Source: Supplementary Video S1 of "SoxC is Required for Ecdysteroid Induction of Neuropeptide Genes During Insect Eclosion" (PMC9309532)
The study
The authors examine the transcription factor gene SoxC in two insects, the red flour beetle Tribolium castaneum and the fall armyworm Spodoptera frugiperda, and ask what part it plays in eclosion (the pupa-to-adult molt) and in the expression of neuropeptide genes linked to ecdysis.

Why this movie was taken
It records the behavior of T. castaneum around eclosion after RNAi. Newly molted final instar larvae were each injected with 400 ng of double-stranded RNA and later filmed with a digital camcorder at 28 ± 1°C. Two wells of a multiwell plate are seen side by side, with handwritten labels. Left, 'dsmalE': control dsRNA against an E. coli gene, one insect. Right, 'dsSOX': dsRNA against the beetle SoxC gene, three insects; the pale copy beside the insect near the wall appears to be a reflection. This is ordinary color video with no fluorescent marker; colors are those of the insects. Playback is 64 times real speed. There is no clock or scale bar, and the real duration is not stated.

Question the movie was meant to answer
How do the insects in the two wells behave and change in appearance during the period of adult eclosion, and do the treatments differ?

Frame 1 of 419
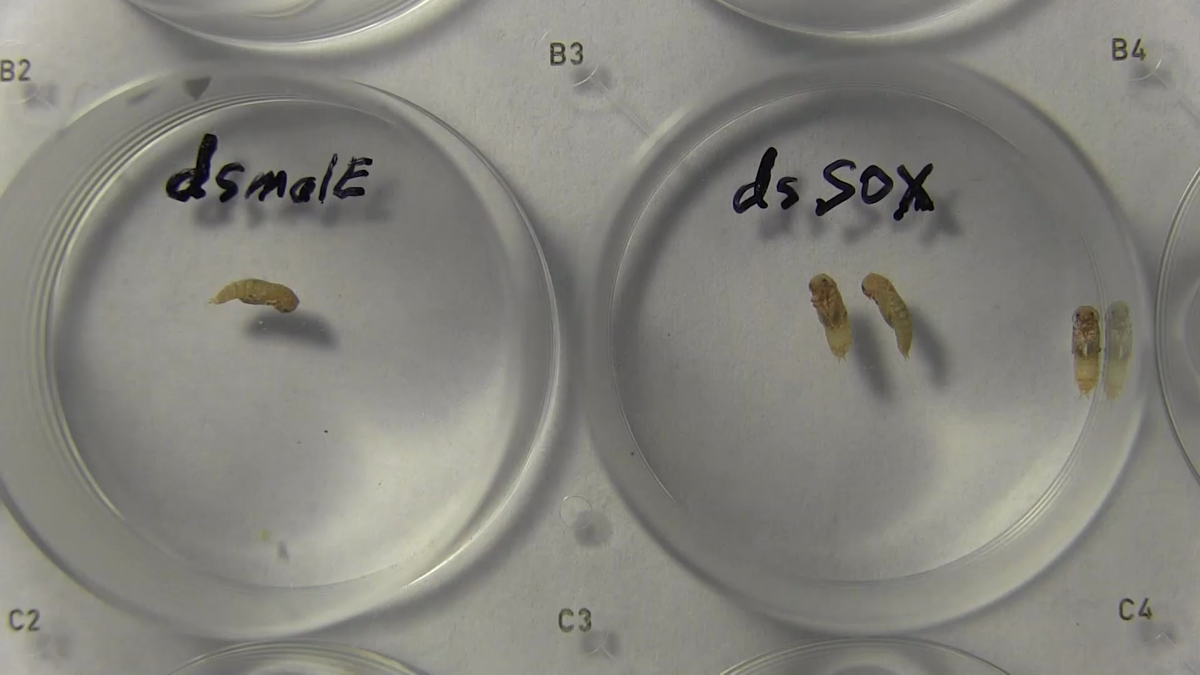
All four beetles are late pupae, probably pharate adults: the adult body is already formed but still enclosed in pupal cuticle. Each shows the pupal shape, with head tucked down, appendages folded against the underside and an abdomen ending in paired urogomphi. In the dsSOX insects the dark eyes and browned head, mouthparts and legs stand out against a paler abdomen, which suggests that adult cuticle is tanning beneath the old one.

In insects generally, falling ecdysteroid at the end of adult development permits release of ecdysis-triggering hormone from Inka cells. This hormone activates central neurons that release eclosion hormone, CCAP and other peptides. The resulting motor programs make the abdomen contract, split the old cuticle and push it backward; bursicon then supports wing expansion and cuticle tanning.

The dsRNA was injected at the start of the final larval instar, so SoxC knockdown could have acted during adult development, on the neuropeptide circuit, or on both. All three dsSOX insects nevertheless reached the pupal stage with visible adult pigmentation. The film tests whether they can perform the shedding behavior, with the single dsmalE insect as control. No split or shed cuticle is visible yet, and one still frame cannot show whether the abdomens are moving.

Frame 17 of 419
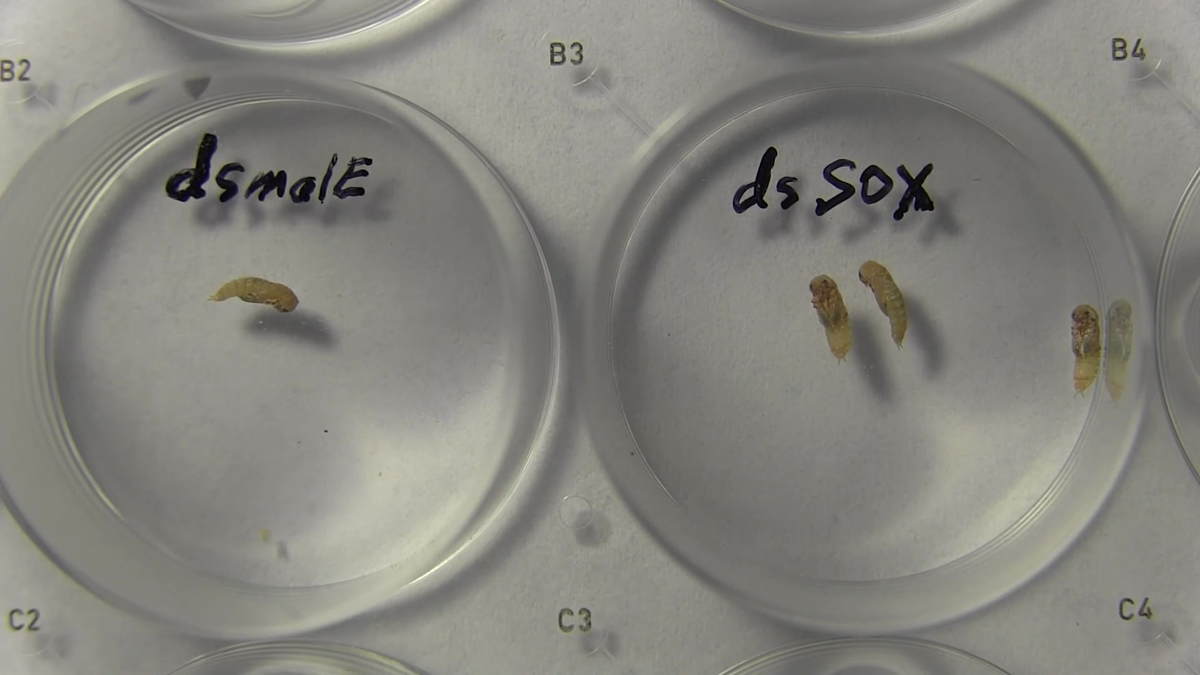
The abdominal muscles of at least one dsSOX pupa are working. The insect lying on its side in mid-well, the third insect in these notes, shifts headward in small steps, by roughly a seventh of its body length, while rolling slightly so that its dark eye shows more clearly. Its legs are still bound under the pupal cuticle, so the abdomen is probably flexing or rotating and pushing the body along the well floor. SoxC knockdown has therefore not paralysed this animal: its motor neurons and abdominal muscles can still produce movement.

Whether this is the ecdysis motor program is unclear. Beetle pupae also swing the abdomen when disturbed, and no regular rhythm can be read from these samples. The first insect, by the wall, and the belly-up neighbour, called the middle insect, make at most slight movements, and the dsmalE control holds its posture. No cuticle has split in either group, so the difference in movement may reflect individual timing rather than treatment.

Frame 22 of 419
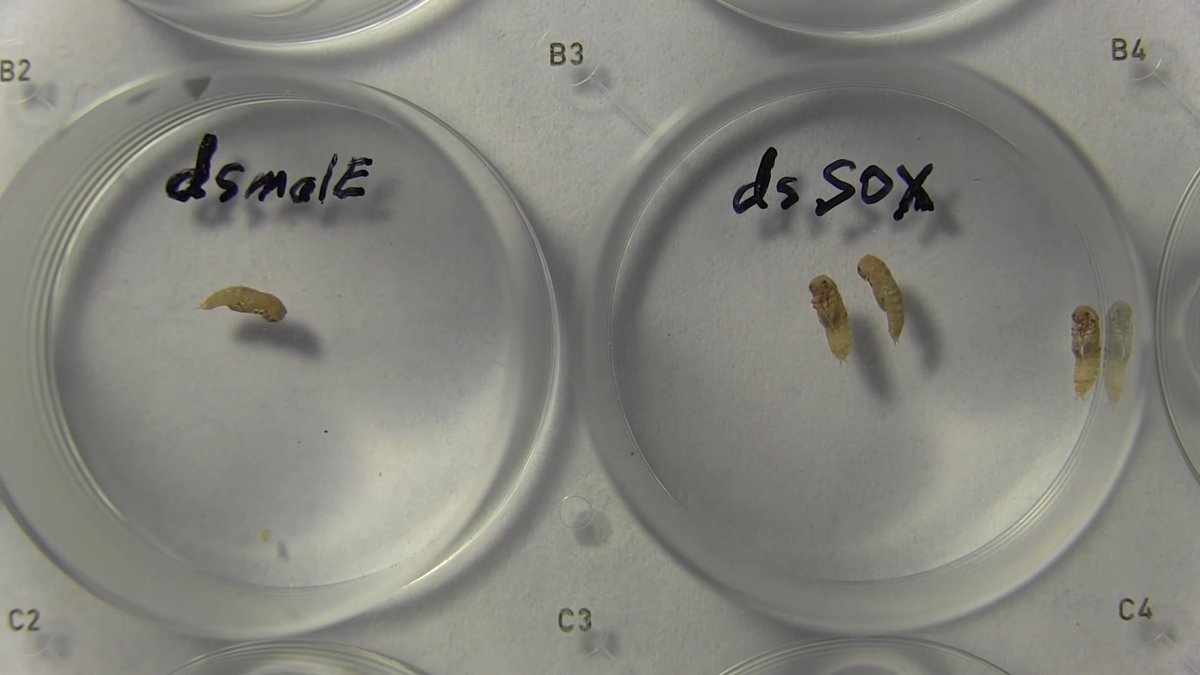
The dsmalE control has begun to move, in brief bouts separated by rest. Its body swings to a steeper angle in one step, holds almost exactly that posture, then swings back to near its starting angle in another step, ending displaced by about a sixth of a body length. Its appendages are still folded, so the abdominal muscles probably drive the pivot, levering the stiff pupa against the well floor.

The stillness between swings argues against continuous strong abdominal pumping at this point. Isolated swings fit spontaneous or disturbance-evoked pupal movement; early pre-ecdysis activity is also possible, although sampling at 64 times speed could hide short contractions.

Among the dsSOX insects, the third creeps slightly farther headward and the other two barely move. Both groups can therefore move while enclosed, which supports reading the earlier difference as individual timing. No old cuticle has visibly split or slid back, so any effect of SoxC knockdown on shedding remains untested.

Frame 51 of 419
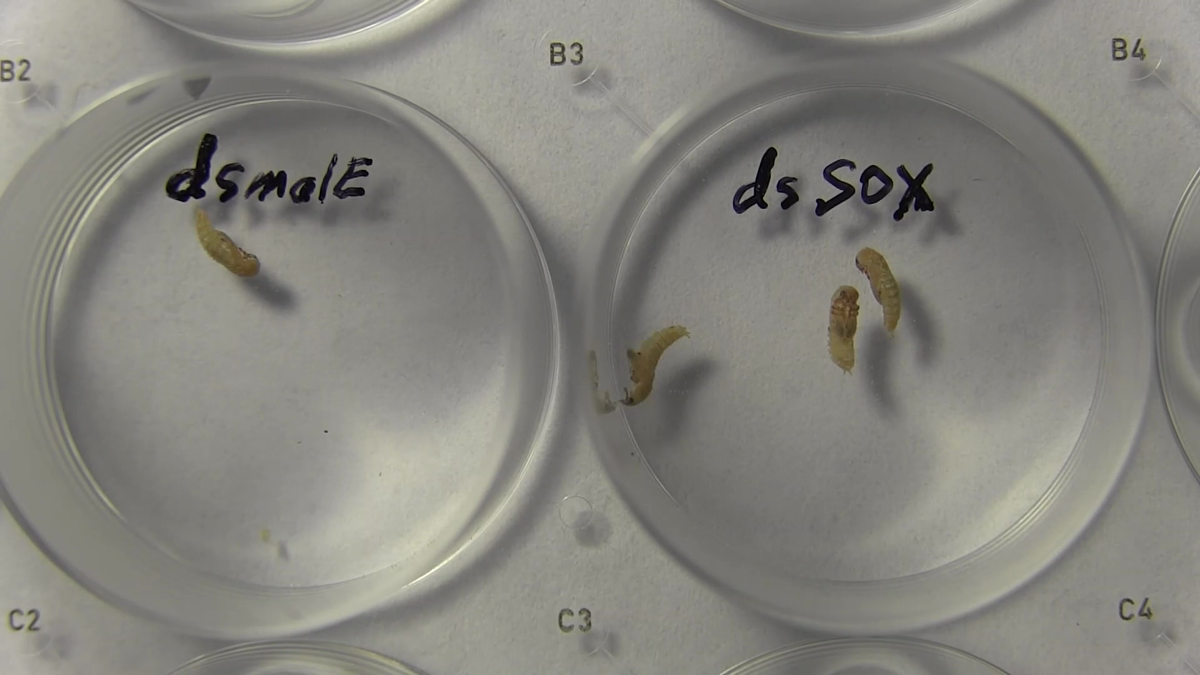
The abdominal muscles of both groups are now producing larger movements, still as bursts between rests. The dsmalE control holds still, then swings and rolls over in one step, so its pigmented appendages face the opposite side; it ends up about two-thirds of a body length away and stays there. The first dsSOX insect, near the wall, turns and curls in the same short window, holds that posture, then crosses nearly the whole well in a single step, ending head-first against the opposite wall.

That trip of just over four body lengths is far beyond the small pivots seen before. Dark processes near its head may be legs working free of the pupal cuticle, which would allow crawling, but abdominal thrashing and rolling could also explain it. A jolt to the plate is less likely, since the third insect and the control keep their places. The middle dsSOX insect rotates in the same step, perhaps because it was bumped, as the crossing leads close past its tail.

SoxC knockdown clearly leaves at least this animal capable of vigorous movement. No cuticle has visibly been shed in either group, so whether that activity can complete ecdysis remains open.

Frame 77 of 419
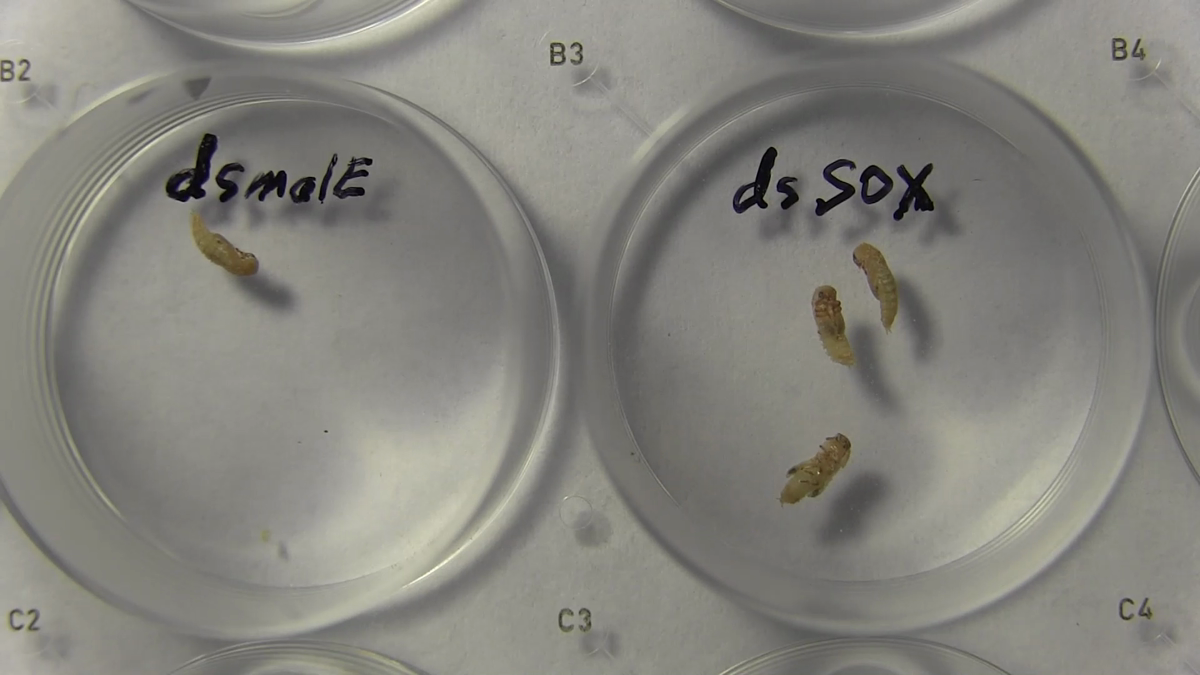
The most active dsSOX insect has its legs at least partly loose from its underside. It moves quickly from one part of the wall to another, then ends up lying belly-up and away from the wall. Its legs project below the head in side view; once it lies on its back, they appear as separate dark lines that change arrangement, with wing tips jutting from its sides. This strengthens the earlier suggestion that the legs were working free and may have powered the crossing, although thrashing could still contribute.

The abdomen still seems to end in paired urogomphi, which belong to the pupal cuticle, so shedding looks incomplete. The pale piece behind the tail vanishes as the insect leaves the wall, so it was a reflection rather than a cast skin. Leg movement and complete shedding may therefore be separating here, but this insect could simply be mid-ecdysis.

The middle dsSOX insect pivots once and then nearly rests; its neighbour and the dsmalE control hardly move, so the control has not yet shown what normal shedding looks like.

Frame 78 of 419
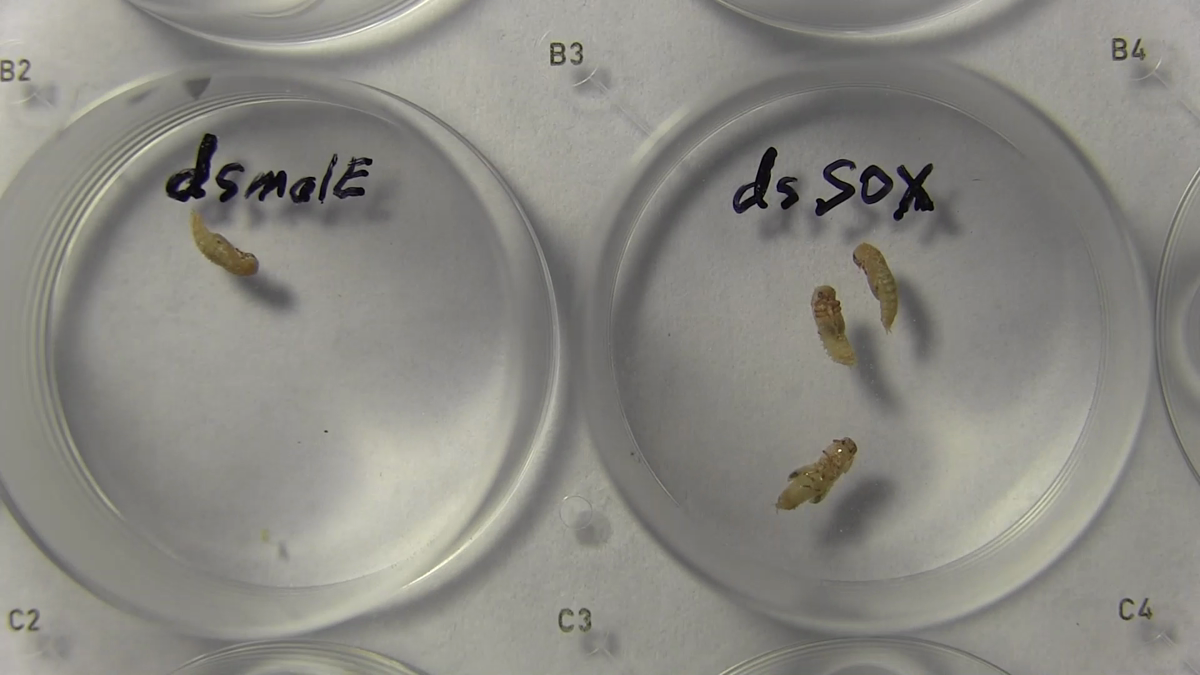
The most active dsSOX insect stays on its back and keeps working its body and legs, without getting any further out of the old cuticle. Its head reaches a little farther forward and its tail a little farther back, so the body looks slightly longer, while the dark leg segments along its underside shift position. Contraction of the abdominal muscles, pushing hemolymph forward, could produce such a stretch, but so could a slight uncurling or roll, and a single step cannot show a rhythm.

The legs have no floor to grip in this posture, so their movement is probably struggling or attempted righting rather than walking. The wing tips still jut from the sides and the tail still appears to carry urogomphi, with no cast skin behind it, so shedding remains incomplete. The other two dsSOX insects and the dsmalE control hold their postures, so this interval adds no comparison between treatments.

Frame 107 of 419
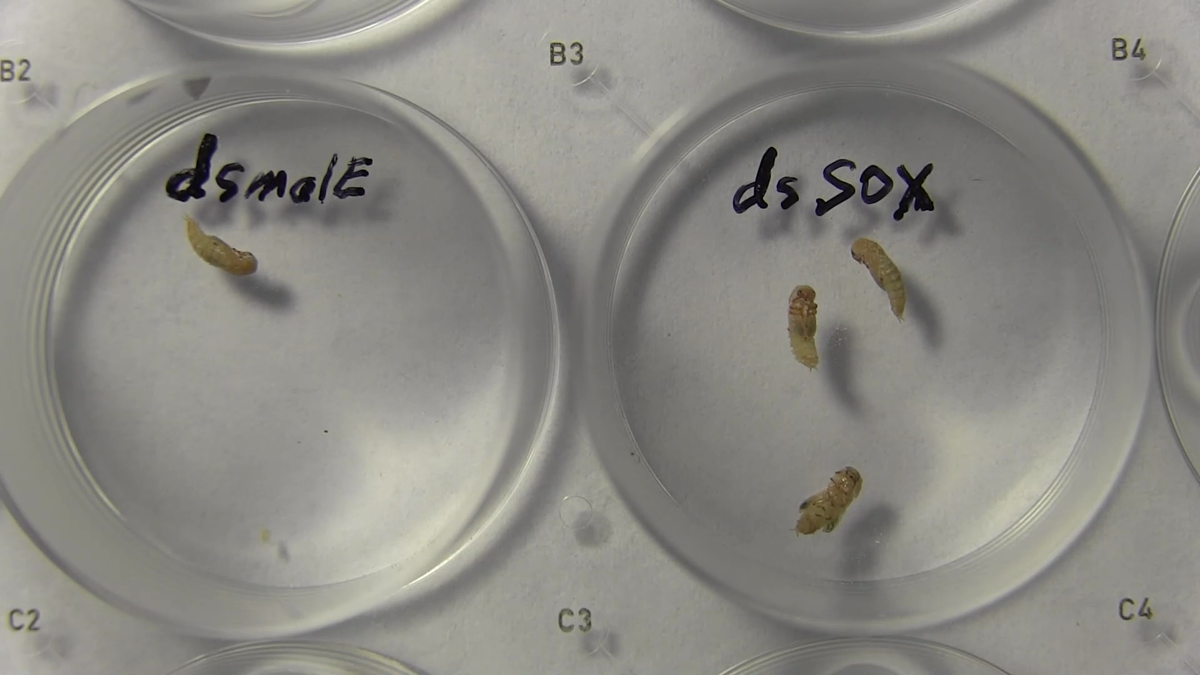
The most active dsSOX insect is flexing and re-extending its abdomen while still lying on its back. Early in the interval its body shortens several times as the tail end curls up, by as much as a fifth, and stretches out again within a step or two; it then settles at a slightly bent, shorter posture and edges tail-first toward the wall. This return weakens my earlier suggestion of hemolymph-driven lengthening; bending of the whole abdomen explains the change better.

Repeated flexion could belong to the ecdysis motor program, which works the old cuticle backward, but attempted righting would look similar and the sampling is too sparse to establish a rhythm. The flexing also fades rather than building up. It is not producing visible shedding: the dark leg segments stay close over the belly, the wing tips jut out as before, and no cast skin gathers behind the tail.

The third dsSOX insect swings once early and the middle one pivots in steps late, while the dsmalE control shifts only slightly. Abdominal motor output thus persists after SoxC knockdown, but without a control eclosion, failure cannot be distinguished from an unfinished molt.

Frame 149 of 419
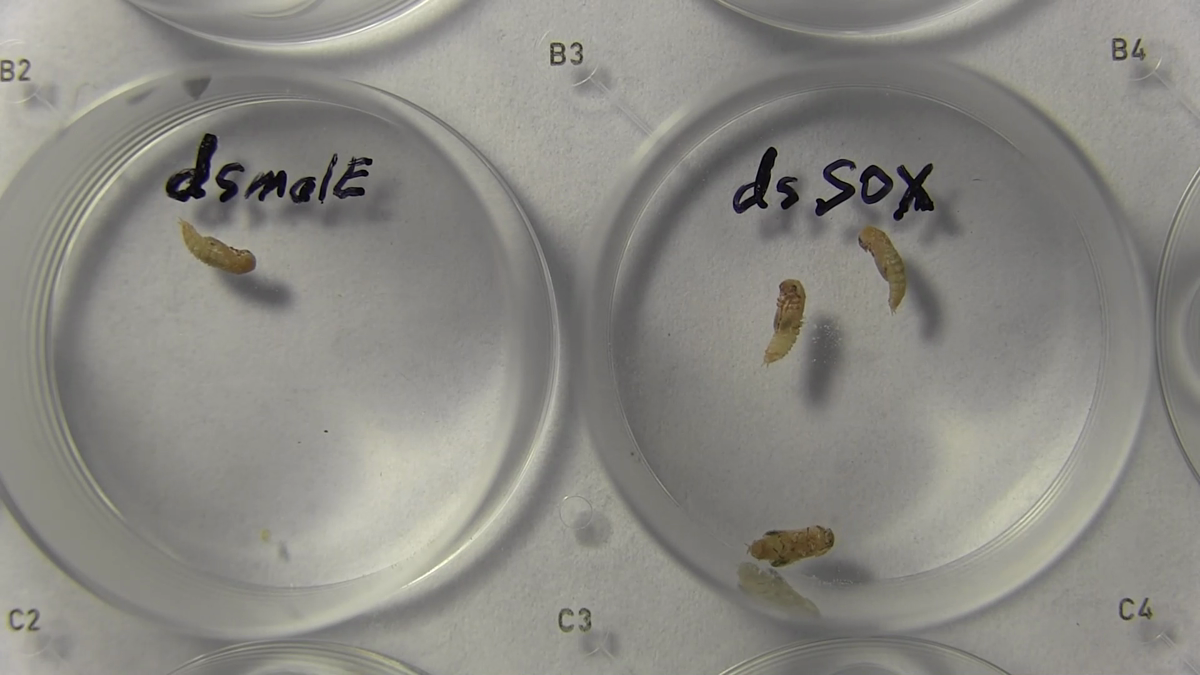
The most active dsSOX insect keeps its abdominal muscles working almost without pause, and the effort moves the whole animal instead of freeing it from its cuticle. Still on its back, it creeps tail-first in small steps until its tail nears the wall, then swings round to lie roughly alongside it. Its legs point upward with little to grip, so repeated abdominal flexion, perhaps with the tail tip or urogomphi catching the floor, is the likelier drive.

This sustained activity differs from the earlier bursts and rests and fits a prolonged ecdysis attempt, although struggling to right itself remains possible. The leg segments still lie over the belly, the wing tips jut out and the tail still bears urogomphi; the pale shape by the wall is its reflection, not a shed skin.

The middle dsSOX insect rolls partly onto its side once and then rests with its appendages folded. Its neighbour and the dsmalE control barely shift, so normal shedding has yet to be seen.

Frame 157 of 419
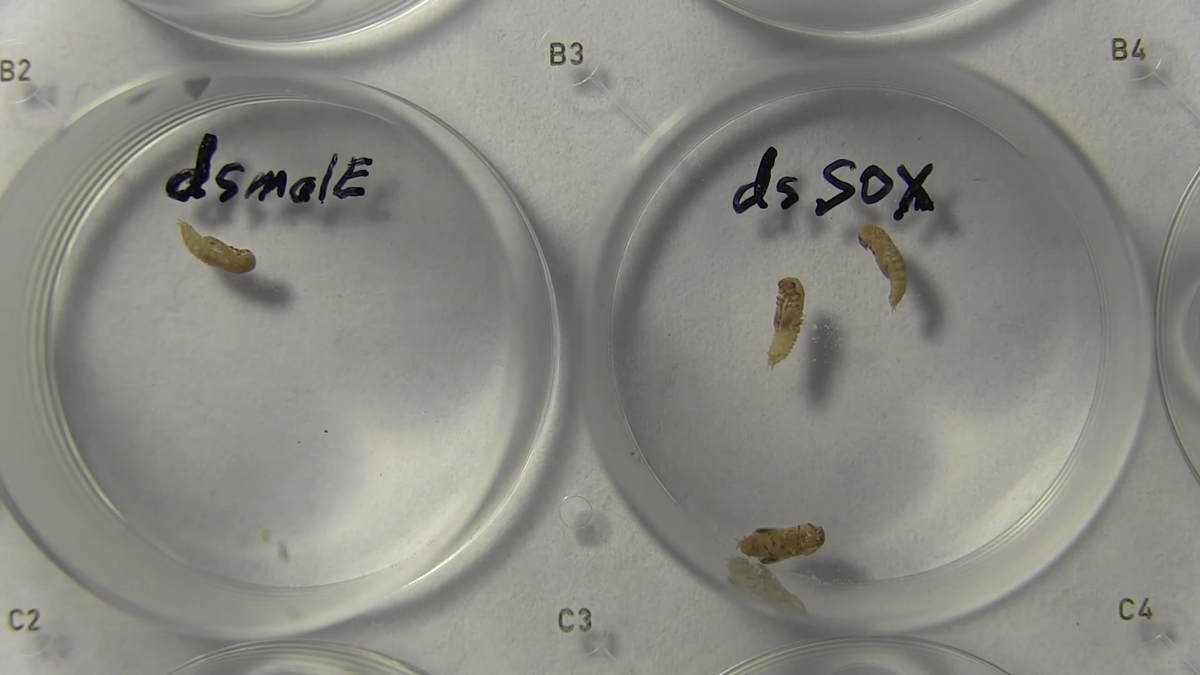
The most active dsSOX insect is still trying to move while encumbered, but its effort gains it little. Lying on its back, it stays almost in place for most of the interval, with small changes in the dark leg segments over its belly, then slides tail-first along the wall by about a tenth of a body length. Abdominal flexion probably still drives this, perhaps with some leg movement. The near-hold before the slide suggests that its output waxes and wanes, so my "almost without pause" was too strong for this stage. Its wing tips still jut out and no skin gathers behind the tail, so shedding has not visibly advanced.

At the very end, the middle dsSOX insect swings its abdomen slightly while its head stays nearly in place, a small pupal-type flexion with its appendages still folded. Its neighbour and the dsmalE control hold still, so the treatments still cannot be compared for shedding.

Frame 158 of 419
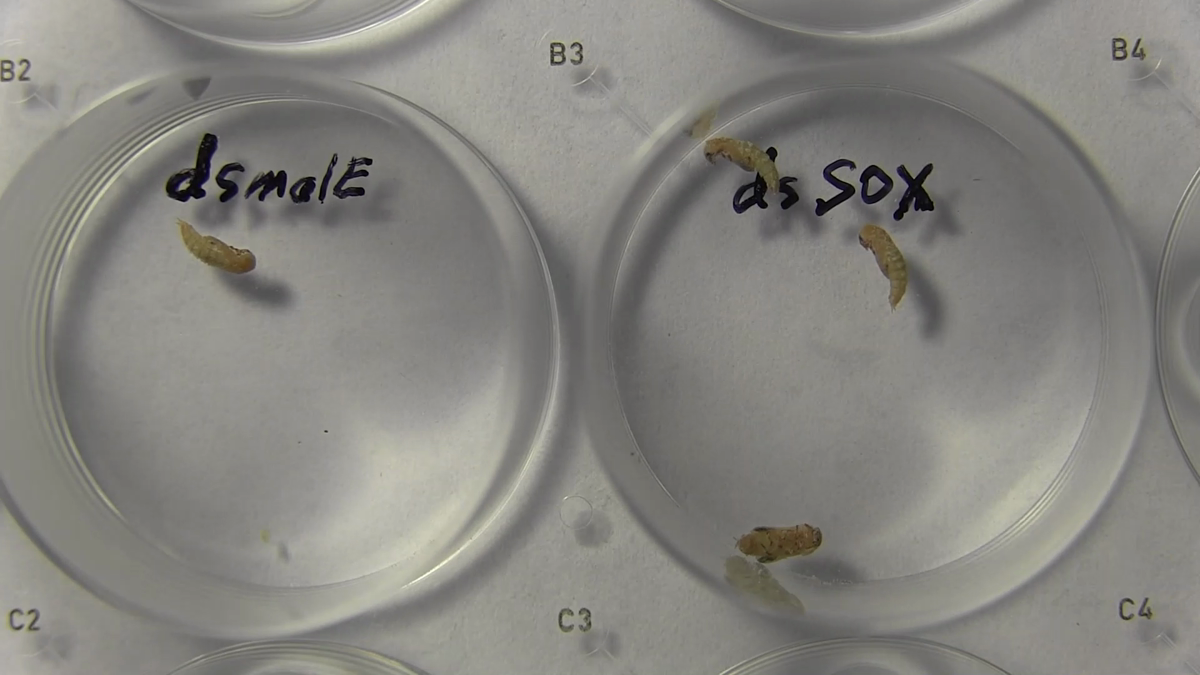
The middle dsSOX insect suddenly travels nearly two body lengths, swinging and rolling from belly-up onto its side until its head lies against the wall. Its abdomen ends up curved, its dark head and leg parts still lie along the underside, and the tail keeps its pupal shape, so it has not visibly begun to shed.

If it moved itself, strong abdominal flexion that flipped or rolled the stiff body is the likeliest drive, since its legs do not look free. The plate does not shift and the other insects stay in place, which argues against a jolt. The light over both wells drops slightly in the same step, however, so a disturbance nearby, handling of this one animal or a break in recording cannot be excluded. If self-driven, a move this long weakens my earlier inference that the first insect needed free legs for its crossing.

A single burst is not evidence of the rhythmic ecdysis program. The most active dsSOX insect only shifts slightly on its back and the dsmalE control rests, so the shedding comparison remains open.

